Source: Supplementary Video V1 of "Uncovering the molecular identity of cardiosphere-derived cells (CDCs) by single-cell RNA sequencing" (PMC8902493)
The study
The authors compare CDCs, cells grown from human heart biopsies, with other non-muscle heart cells, and test in culture what extracellular vesicles (EVs) released by CDCs or cardiac fibroblasts do to other cells.

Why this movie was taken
It belongs to a set of six scratch (migration) assays. Primary human endothelial cells, from thoracic vessels of bypass surgery patients, were treated with mitomycin C to prevent proliferation, and a scratch was made in the cell layer. The six conditions are endothelial medium with supplements (positive control), serum-free medium (negative control), and serum-free medium with infant or adult CDC-EVs or fibroblast-EVs. The file carries no condition label; by file order it is probably the positive control, but this is unsure. Single greyscale panel with no described fluorescent marker. The printed clock runs from day 0, 0:00 to day 2, 0:00 (48 h), with about 48 distinct images, so roughly one per hour. The scale bar at lower left appears to read 500 µm.

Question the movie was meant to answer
How do the endothelial cells, and the cell-free area, behave over time after the scratch in this condition?

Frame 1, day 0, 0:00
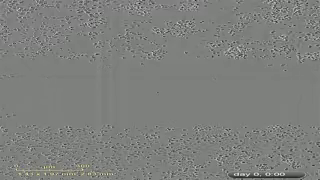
Primary human vascular endothelial cells normally line vessels as a thin monolayer, held to each other by VE-cadherin junctions and to their matrix by integrins. A scratch removes neighbours along a line. From other endothelial work, the cells facing the space lose contact restraint, polarise, push out Rac- and actin-driven lamellipodia and crawl in, pulling followers through their junctions, while growth factors such as VEGF and FGF sustain the movement. Mitomycin C crosslinks DNA and blocks division, so any closure here should come mainly from migration and spreading. The assay asks how well this medium, probably the supplemented positive control, supports that.

At time zero the endothelium is freshly wounded and has not yet responded. Two cell populations face each other across an almost empty band, roughly 0.7 mm wide by the printed field size of 1.43 × 1.97 mm; the picture is squashed across the wound, so distances and cell lengths in that direction look too short. Only a few stray cells or fragments lie inside. The layer is not a uniform sheet: cells on one side are clumped with patches between them that look bare, while the opposite side is more even. Cells look small and compact, with no protrusions resolved at the margins, which would fit retraction after scratching or incomplete spreading, although thin lamellae could be hidden. Junctions cannot be judged in this unlabelled view.

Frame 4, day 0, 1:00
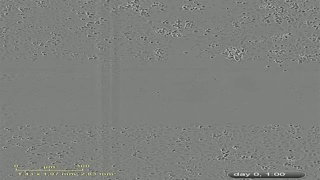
The endothelial cells are flattening and re-spreading on their substrate, but they have not yet begun to close the wound. Most of the compact, high-contrast cells seen at time zero have given way to low-contrast, finely textured cells that now occupy much of the ground between the clumps, as expected when rounded cells thin out. Underneath, integrins are probably engaging matrix and Rac- and Arp2/3-driven actin is extending the cell edges, relieving the contraction caused by scratching and medium change. Loss of loosely attached cells, or a focus or compression difference, could contribute to the fading.

Both wound margins stay essentially where they were, and the few stray cells just inside the space barely move, so there is no net migration yet. A dense clump at one margin remains compact, perhaps piled-up or poorly attached cells.

Patches that looked bare an hour ago now carry faint texture, so either cells have spread into them or thin cells there were too faint to resolve.

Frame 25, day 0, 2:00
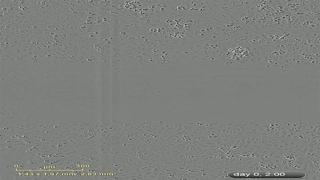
The endothelial cells are still spreading, and those facing the wound may be starting to extend into it. Across both layers the low-contrast texture is more continuous and includes more short, elongated shapes, so cells are flattening and probably taking on front-rear polarity. This supports re-spreading over cell loss as the main reason for the earlier fading.

Both margins reach slightly further into the gap, by roughly 10-30 µm and at most about one cell length, unevenly, while strays deeper inside hardly move. That fits edge cells pushing out Rac- and actin-driven lamellipodia over fresh integrin adhesions, but thin lamellae becoming visible would look similar, so sustained migration is not yet shown. The dense clump shifts slightly along the margin yet stays compact, feeding no cells into the space.

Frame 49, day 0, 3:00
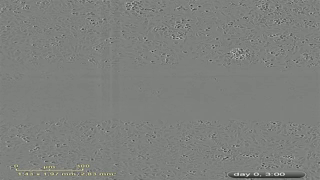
The endothelial cells now appear to be migrating as well as spreading, although closure has only just begun. A second successive small advance at parts of both margins, clearest on the more even side, narrows the gap by perhaps a few tens of micrometres, while strays inside it stay put and rule out stage drift. Repeated forward movement makes crawling more likely than thin lamellae merely becoming visible, and probably reflects edge cells keeping a Rac-high front and renewing integrin adhesions there.

Behind the margins, clustered cells rearrange: several high-contrast groups loosen or change shape, and elongated low-contrast cells fill more ground between them. Some rounded cells near the edge shift along the margin instead of into the space, so direction is not yet uniform, and some cell movement may go into filling bare patches within the layer. The dense clump still holds together, so its cells probably adhere more to each other than to the matrix.

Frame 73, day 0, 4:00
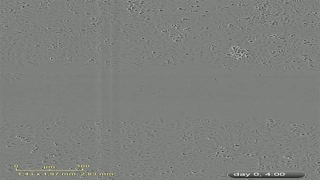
The endothelial cells keep crawling into the wound while the layer behind them knits together, so early migration is continuing without an obvious burst. Both margins gain roughly another 10-20 µm, less than a cell length, while strays in the gap hold position. The advance is uneven: on the clumpier side, faint elongated cells now fill part of a recessed stretch of the margin, and a small group beside the dense clump edges slightly forward.

Within the layer, fewer compact cells stand out and spindle-shaped texture is more continuous between clusters. Cells are probably spreading and re-forming VE-cadherin contacts, which would later let leaders pull followers, though coordinated movement cannot be judged yet. One compact cell near the recessed margin is no longer recognisable; it may have flattened, moved or detached.

The dense clump is slightly more open, with a more irregular outline, which hints that its cells are beginning to loosen, but it has not dispersed.

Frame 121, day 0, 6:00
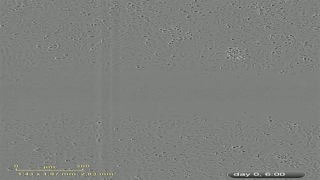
The endothelial cells are now advancing steadily from both sides, so wound closure is clearly under way. Over two hours each margin gains roughly 20-40 µm, unevenly. One compact pair at the clumpier margin appears to have moved forward in both hours, while a stray just ahead of it hardly moves and is nearly reached by the layer. A few faint cells also show just beyond both edges, probably early leaders whose Rac-driven fronts are outrunning their neighbours. With division blocked, crawling and spreading best explain the gain.

Behind the edges, cells are longer and locally aligned in streams that do not all point into the gap. The texture of the layer drifts toward the gap at roughly 8-13 µm per hour within about 100 µm of each margin, and much less by about 200 µm back, so followers are being recruited from the front rows first. They may be coupled by VE-cadherin contacts, but pulling is not shown, and each row could also be crawling on its own.

The dense clump is less tightly packed and lower in contrast, supporting the earlier hint of loosening; its cells are probably beginning to spread, though it remains intact. Two strays in mid-gap have faded but stay in place, so they are attached but not crawling, either poorly motile cells or debris.

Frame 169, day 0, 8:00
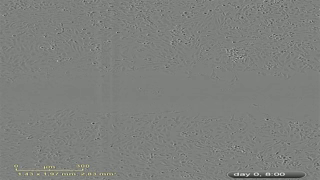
The endothelial sheets keep invading the wound, and individual leader cells are now clear. Each margin gains roughly 30-50 µm in two hours, similar to or slightly faster than before. Ahead of the clumpier margin, two faint cells turn toward the space and then take on branched shapes, as expected when Rac-driven protrusions explore fresh matrix while the rear stays anchored. From the opposite side, a small isolated cell seems to travel further into the gap, mostly in the second hour, probably crawling without neighbours holding it, although its identity between hourly images is uncertain.

Part of that more even margin advances as a smooth front. Junctional tension could keep these neighbours together, but no actin cable can be seen.

The dense clump loses a little more contrast and its centre begins to open, so some of its cells may be flattening, yet it keeps a distinct outline and does not merge with the layer. The mid-gap strays still do not move.

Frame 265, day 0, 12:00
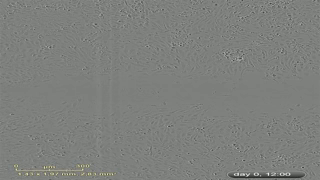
The endothelial sheets keep invading at a fairly steady pace, with cells near the wound increasingly moving as aligned streams. Each margin gains roughly 30-60 µm in four hours, leaving about half of the original gap, or a little less. On the more even side, a group of slender cells lying oblique to the edge advances repeatedly, roughly 100 µm in all, and its foremost cells end up partly separated from those behind. Rac-driven fronts probably pull while VE-cadherin contacts align followers, until leaders outpace them. In other cell sheets with division blocked, movement likewise starts at the front and spreads backward [PMC5990758], which fits followers being recruited here.

The scouts ahead of the clumpier margin progress mainly in the first two hours, then gain little, although hourly images make their identity uncertain. A lone cell opposite, if the same one, wanders along the wound instead of across it. Cells without neighbours may thus steer less consistently than the sheet.

The dense clump's centre has opened, but a high-contrast rim persists, so many of its cells probably remain poorly spread.

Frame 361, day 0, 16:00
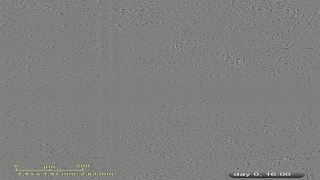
The endothelial sheets keep closing the wound, and at one end the opposing fronts now appear to be meeting. Each margin gains roughly 50-80 µm in four hours, at or slightly above the earlier pace, leaving roughly a quarter to a third of the original gap over most of its length. At that end, cells from the clumpier side extend into the space by the third hour, and an hour later faint cells nearly or fully bridge it. Whether they have formed VE-cadherin junctions cannot be seen.

Elsewhere, long slender cells beneath the dense clump and farther along that margin reach obliquely into the gap, probably leaders with Rac-driven fronts and rears still attached near followers. Opposite, a compact pair, if the same cells throughout, advances mainly in the first hour, then slows, so leaders do not move evenly.

The dense clump becomes more elongated and stays high in contrast, supporting the view that many of its cells remain poorly spread. It also shifts about 30 µm toward the gap, more slowly than the margin ahead of it, so it is probably carried by the layer while the cells between stretch out.

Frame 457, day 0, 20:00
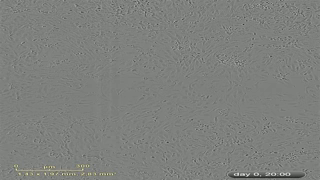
The endothelial sheets have now met along much of the wound, turning two advancing fronts into a thin, uneven bridge. The middle is crossed first, about two hours into the interval, by oblique cells from both sides. Faint, separated cells then occupy most of the rest, leaving smooth pockets mainly beyond the dense clump and in a smaller stretch at the other end. With division blocked, the same cells must cover more ground, so those in the former gap are probably widely spread, with incomplete VE-cadherin contacts.

At the end that bridged first, the new cells show no shared direction, with a few long ones still reaching across the wound. Opposing neighbours probably block further forward crawling, so polarity becomes local.

Behind the more even margin, compact cells gather into a branching string beside smoother patches, suggesting local crowding or contraction while neighbours stretch. The dense clump broadens along the wound with little further loss of contrast, so it is changing shape without clearly dispersing.

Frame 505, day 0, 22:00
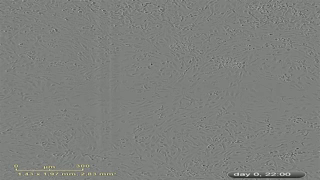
The endothelial cells have shifted from invading the wound to filling in and rearranging the thin bridge. Faint, slender cells enter the smooth pocket beyond the dense clump and thin out its edges, but it and the smaller pocket toward the other end are still not clearly filled. Beside that smaller pocket, a fan of oblique cells on the clumpier side points into the space from the first hour on, probably with Rac-driven fronts still drawn to free matrix.

In the middle, oblique streams look more continuous across the former gap, and small compact groups now sit within it. Cells are thus still moving after contact, as expected while VE-cadherin junctions mature, though these cannot be seen.

The branching string behind the more even margin largely breaks up, so it was probably a passing grouping rather than lasting contraction. The dense clump stays spread along the wound and still stands out from the layer.

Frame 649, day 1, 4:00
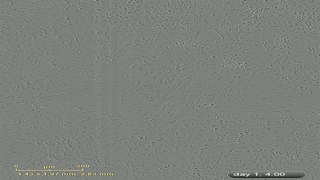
The endothelial cells are extending cover over the former wound, and much of the movement is now rearrangement within a joined layer. Faint, slender cells gradually extend through both smooth pockets. The smaller pocket no longer stands out clearly, while the smooth ground in the one beyond the dense clump shrinks by roughly half but stays the sparsest, its cells probably stretched thin because division is blocked. Long slender cells line that pocket and reach obliquely across the former gap, as do streams in the middle, so the direction of closure is still partly kept.

At the end bridged first, a compact group appears within the first hour, persists as a short string and then loses contrast over the next few hours. Cells probably gather or contract briefly, then re-spread. Such exchange does not prove that contacts are missing: in zebrafish vessels, endothelial cells move over each other while keeping VE-cadherin junctions, using junction-based lamellipodia [PMC6119192].

The dense clump becomes shorter and rounder but remains compact.

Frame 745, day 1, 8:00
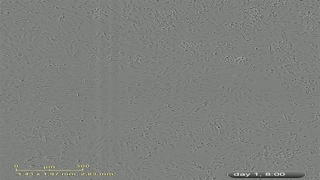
The endothelial cells are now mostly rearranging within a joined layer, and directed movement toward the former gap has all but stopped. Beside the sparse pocket beyond the dense clump, slender cells turn into a curved fan over the first two hours, then become less distinct by the fourth. They are probably still probing the thinly covered ground with Rac-driven fronts, but cover there grows only slightly and a smooth patch persists. It may hold very flat cells too faint to resolve, or a small remaining opening.

Compact groups in the middle of the former gap loosen into oblique streams, while a short oblique string stands out nearby. Cells therefore continue to exchange neighbours, probably because their VE-cadherin contacts are still being remodelled or remain incomplete.

The dense clump narrows across the wound, mostly from the second hour, and its contrast rises at one end. It also moves roughly 50 µm back from the former gap, the reverse of its drift during closure, so tension in the layer may now pull it away. Its cells probably still cohere or contract more than they spread, while another compact group behind the same margin stays in place.

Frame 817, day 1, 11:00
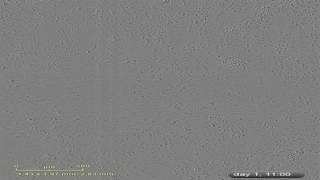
The endothelial cells are still exchanging places within a joined layer, and the sparse pocket beyond the dense clump shows no net gain in cover. Slender cells along its border on the more even side replace the earlier fan: by the second and third hours, short curved and upright shapes sit farther along that border, while a smooth patch persists in the pocket. Rac-driven fronts probably still probe there, but with division blocked few cells may be available to fill it, and very flat cells could be hidden.

The dense clump broadens across the wound and loses its bright end, mainly in the third hour, while shifting roughly 50 µm toward the former gap. This reverses its recent narrowing and retreat, so contraction and relaxation may alternate without the cells dispersing.

Behind the more even margin, compact cells form a larger, looser group, while the oblique string in the former gap fades, and a similar one stands out nearby by the third hour. Such short-lived groupings suggest that VE-cadherin contacts remain adjustable, though none are visible.

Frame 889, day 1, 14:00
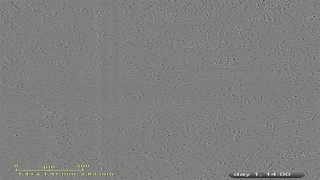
The endothelial cells keep reorganising within the joined layer, with cells behind the more even margin drawing together in one place while a group farther along loosens. At the end bridged first, scattered compact cells gradually line up over three hours into a branched strand, running mainly across the wound direction, beside smoother patches. Actomyosin tension passed through cell contacts probably gathers some cells while neighbours stretch thin. With division blocked, crowding in one place must leave fewer cells elsewhere. It resembles early cord formation, but a similar string broke up before, so it may not last.

The larger loose group behind the same margin thins mainly in the second hour, leaving slender oblique cells and a short compact string. Near the sparse pocket, slender cells form a clear oblique fan by the second hour, and by the third a few lie between the dense clump and the pocket. The smooth ground there shrinks to about half, so Rac-driven probing is probably now extending cover, although a small patch remains. The dense clump shortens along the wound but stays together, consistent with cells that cohere more than they disperse.

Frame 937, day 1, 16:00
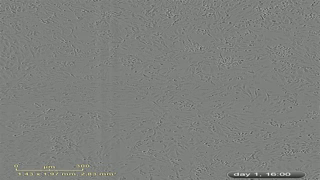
The endothelial cells keep regrouping within the joined layer, and the branched strand at the end bridged first has come apart. Its compact cells spread into a looser band in the first hour; by the second they leave a rounded patch farther behind the more even margin, with short slender cells where the rest of the strand had been. This weakens the idea of early cord formation: cells probably pulled together by actomyosin, then gave way as contacts and adhesions were remodelled.

Elsewhere, a new compact group gathers near the clumpier margin, while a group beside the dense clump opens into slender oblique cells. The dense clump itself gains a spiky, radiating outline by the second hour, so its border cells are probably extending onto matrix, though the core holds together. Near the sparse pocket, the fan of slender cells now sits farther along the wound, but a smooth patch persists. Motility thus continues, without a clear gain in cover.

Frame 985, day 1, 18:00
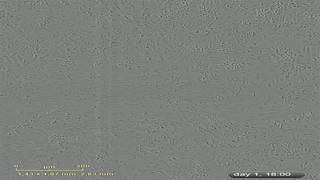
The endothelial cells keep changing neighbours within the joined layer, and those behind the more even margin now line up in a broad stream. Slender cells there form a fan pointing obliquely toward the former gap in the first hour, then spread into a wider, roughly parallel field by the second. Crowding and contact guidance probably align them, perhaps with pulling through VE-cadherin contacts, which cannot be seen.

At the end bridged first, the rounded patch becomes more distinct while compact cells beside it line up in a short oblique string. Earlier strings were brief, so this probably reflects another local contraction rather than cord formation.

The dense clump loses its spiky outline within the first hour and becomes a smoother, rounder group. Its border cells probably retracted or realigned, so the earlier extension did not lead to dispersal. Near the sparse pocket, the fan breaks into a few separate, sometimes branched cells, probably probing individually, and little smooth ground is left between them. The pocket is now close to the rest of the layer in cover.

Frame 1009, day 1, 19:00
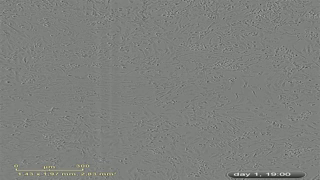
The endothelial cells keep exchanging neighbours within the joined layer, most clearly in the middle of the former gap. There, long slender cells that crossed at a shallow angle give way within the hour to a shorter, steeper bundle of oblique cells, with smoother ground beside it. Cells probably turn as Rac-driven fronts and neighbour contacts shift, drawing together locally while others stretch thin. Next to it, two compact groups at the clumpier margin loosen or shift.

Behind the more even margin, the broad stream becomes patchier, so its alignment was probably brief. At the end bridged first, the short oblique string breaks up and the rounded patch persists less distinctly, again favouring temporary contraction over cord formation. The dense clump loosens slightly without dispersing. Near the sparse pocket, separate cells change position or shape, with no clear gain in cover.

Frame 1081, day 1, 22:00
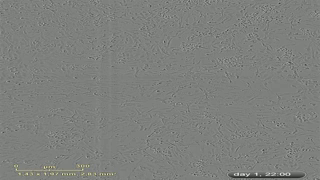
The endothelial cells keep regrouping within the joined layer, gathering in some places while neighbouring ground thins. At the end bridged first, the rounded patch behind the more even margin loosens into streaks in the first hour, then regathers over the next two into a broader, more distinct group beside smooth ground. Its return at nearly the same place suggests a lasting crowded or weakly adherent spot, with actomyosin tension and re-spreading altering its shape. A smaller compact group forms opposite by the second hour, then loosens.

In the middle, the steep bundle opens into separate oblique cells and a short branched string, so that gathering was brief too. The dense clump becomes shorter and rounder, and a few slender cells lie between it and the sparse pocket by the third hour, probably probing with Rac-driven fronts. Smooth ground in the pocket roughly doubles, either reopened or covered by very flat cells, so its cover is not stable. With division blocked, local crowding probably draws cells away from it.

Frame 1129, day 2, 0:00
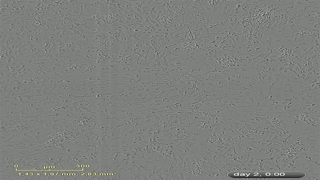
The endothelial cells end the 48 hours as a joined but still mobile layer, regrouping locally without a clear gain in cover. At the end bridged first, the rounded patch loosens in the first hour, then draws out obliquely. Between it and the former gap, slender cells converge into a star-like cluster, then a compact group by the second hour. Cells there are probably pulled together by actomyosin through shared contacts. Farther along, an open ring of cells behind the more even margin breaks into a looser oblique string.

The dense clump loosens, then recompacts into a distinct oval, so its cells still cohere without dispersing. Short strings of cells shift within the sparse pocket, yet small areas of smooth ground remain, open or thinly covered.

Overall, the fronts mostly met by about 20 hours, then late filling and remodelling replaced advance. With division blocked, migration and spreading best explain closure. None of the five companion movies closes as fully, and sustained motility fits the supplemented medium, so this is most likely the positive control, though the file carries no label.

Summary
Endothelial cells close a wound by spreading, crawling into free space and meeting opposing neighbours. Cells compact at time zero flattened mainly in the first hour, with almost no net advance; both margins began to creep inward in the second hour. They then moved steadily, the gap of roughly 0.7 mm falling to about half, or a little less, by 12 h. Cells within about 100 µm of each margin drifted with it at roughly 10 µm per hour, those farther back much less at first, so movement was led from the front. Slender cells led unevenly, sometimes in streams and sometimes alone, probably driven by Rac-dependent actin protrusion and integrin adhesion, with VE-cadherin contacts linking followers. These molecules were not imaged. The fronts first met at one end around 16 h and along much of the wound by about 20 h, an average of roughly 15-20 µm per hour per front. Mitomycin C blocks division, so migration and spreading best explain this. Directed drift then all but stopped, while cells filled remaining pockets and kept exchanging neighbours, gathering into short-lived groups and loosening again. The last sparse pocket filled until about day 1, 17:00, then thinned again.

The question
This movie answers the question well for one field. The cell-free area was open at 0:00, clearly narrower at 6:00, about half by 12:00, bridged along much of its length by 20:00, and mostly occupied at 22:00. Cover kept improving slowly to about day 1, 17:00. Only a few per cent of the former gap then looked smooth. Complete closure cannot be confirmed, because very thin cells may be invisible and junctions are unlabelled. In the five companion movies about half to three quarters of the same central band still looks cell-free near the end. In the two with the best-defined gaps, cells stay compact and hardly advance as a sheet. This contrast fits supplemented medium, so this is probably the positive control. Some companion fields begin with fewer cells or wider bare areas, and none is labelled, so effects of serum or EVs need the condition key, replicates and measured areas.

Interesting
1. The dense clump beside one margin stays together for 48 h. It shifts about 130 µm toward the gap between 4 h and 24 h, falls back about 50 µm once directed movement has stopped, then moves forward again, so it may report tension in the layer around it. Its cells may adhere to each other more than to matrix, be dying, or be contaminants. Persistence is clear; cause is uncertain. Test with viability dye, CD31, VE-cadherin and smooth-muscle or fibroblast markers.

2. Cells repeatedly gather into strings or patches and come apart within hours, as near the end bridged first (day 1, 14:00-16:00). This could reflect pulses of actomyosin tension or abortive cord formation. I am fairly sure of the regrouping, unsure of the mechanism. Test with VE-cadherin and myosin reporters, traction microscopy and ROCK inhibition.

3. The pocket beyond the clump fills many hours later than the rest and then partly thins again. Few cells may be available without division, the scratch may have damaged the matrix, or flat cells may be hidden. Confidence is moderate. Test with membrane dye, matrix staining, and cultures without mitomycin C.

